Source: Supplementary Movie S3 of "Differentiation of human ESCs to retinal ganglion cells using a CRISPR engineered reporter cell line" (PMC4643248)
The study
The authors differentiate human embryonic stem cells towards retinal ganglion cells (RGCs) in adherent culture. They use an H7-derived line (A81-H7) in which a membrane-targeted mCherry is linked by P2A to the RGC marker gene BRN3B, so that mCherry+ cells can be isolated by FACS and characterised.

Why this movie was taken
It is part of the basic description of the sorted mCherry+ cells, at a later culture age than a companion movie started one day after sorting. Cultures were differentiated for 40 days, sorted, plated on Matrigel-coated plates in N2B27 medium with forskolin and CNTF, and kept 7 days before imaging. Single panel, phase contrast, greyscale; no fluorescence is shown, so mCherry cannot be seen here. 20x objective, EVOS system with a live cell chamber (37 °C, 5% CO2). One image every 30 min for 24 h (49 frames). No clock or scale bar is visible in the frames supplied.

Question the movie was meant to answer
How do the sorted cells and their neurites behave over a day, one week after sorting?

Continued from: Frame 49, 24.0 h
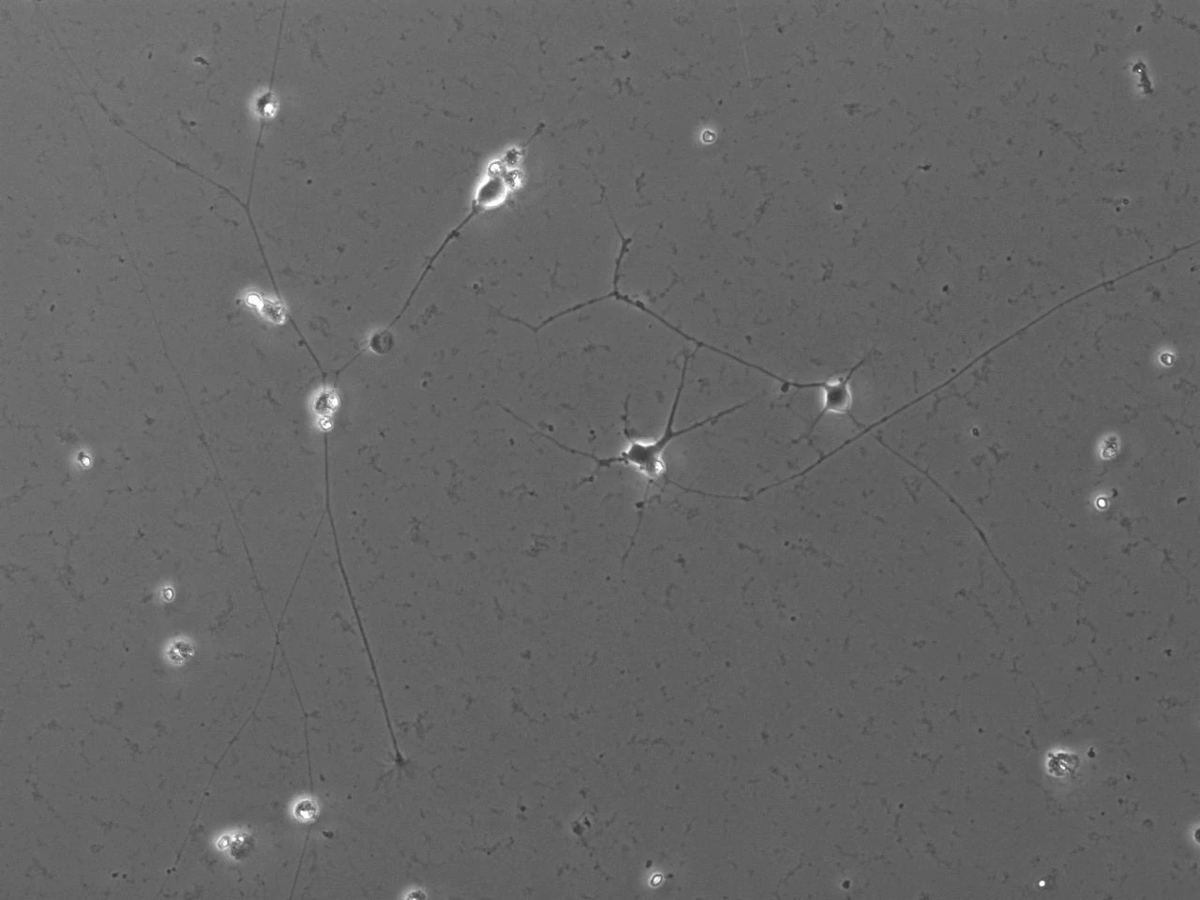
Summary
These presumptive RGCs run as mechanical systems. Growth cones explore, and shafts thicken or collapse, probably as microtubules and cytoplasm are reallocated and tension shifts. The soma often follows. From 0 to 6 h the central neuron repeatedly switched its dominant process, and by 2 h the right-hand neuron had withdrawn both main processes, then rebuilt them. Their first contacts, at 2.0 and 6.5 h, each failed within about half an hour. By 9 h the right-hand neuron had rerouted its long process through a side branch. Between 6 and 9 h the upper-edge cell migrated into view; its soma then stayed nearly still while its leading process grew far down the dish by 24 h. From about 9.5 h contacts multiplied: fibres were crossed, drawn into Y-junctions, held by sliding attachments, or broken and remade (20.0–20.5 h). By 19.5 h the upper neuron's neurite, joined to another fibre from the start, was pulled into a sharp Y although its soma barely moved. At 23–24 h the central neuron reached the right-hand neuron, whose soma became compact and multipolar.

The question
One week after sorting, the followed cells remain alive and motile. Their neurites extend, branch, retract, reroute and touch, often within 30–60 minutes, without uniform net growth. Somata range from nearly stationary (upper neuron) to shuttling locally (central and right-hand neurons) or migrating (upper-edge cell, 6–9 h). The movie answers the behavioural question clearly for these few cells: 0.0, 3.5 and 9.0 h show remodelling, and 19.5 and 24.0 h show long outgrowth and contacts. It answers only partly for the sorted population, because one field holds few cells. It cannot show RGC identity, axon–dendrite status, synapses or firing. Nor can it show change with culture age: the companion one-day field is much denser, so the two are not like for like.

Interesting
First, neurite attachments slide and deform neighbouring fibres (9.5–24 h) without obvious soma displacement. In olfactory axons, such junctions zipper and unzipper as adhesion and tension compete (PMC5478281), so no synapse is needed to explain them. I am confident of the deformation, less so of the mechanism. Laser-cutting one fibre and measuring recoil, with labelled adhesion and synaptic proteins, would test it.

Second, process growth preceded thickening and soma movement at 4.5–6 h, and the central soma's move at 22.5–23 h followed growth too. At 14–15 h the order could not be resolved, and process length did not always predict pull. Growth-led traction is therefore only moderately supported, and half-hour sampling is too coarse to order many steps. Faster live actin and microtubule imaging, traction-force microscopy and myosin II inhibition could separate them.

Third, the right-hand neuron's branches traded length and thickness reversibly (9–24 h), suggesting competition for shared cytoskeletal supply or tension. Chance bursts are an alternative: in multipolar hippocampal neurons, actin waves widen one neurite at a time, once or twice an hour, and the gain fades within about half an hour (PMC4805541). I am moderately sure of the exchange; focus affects thin fibres. Severing or locally depolymerising one branch should strengthen its sister if they compete, but not if bursts are independent.

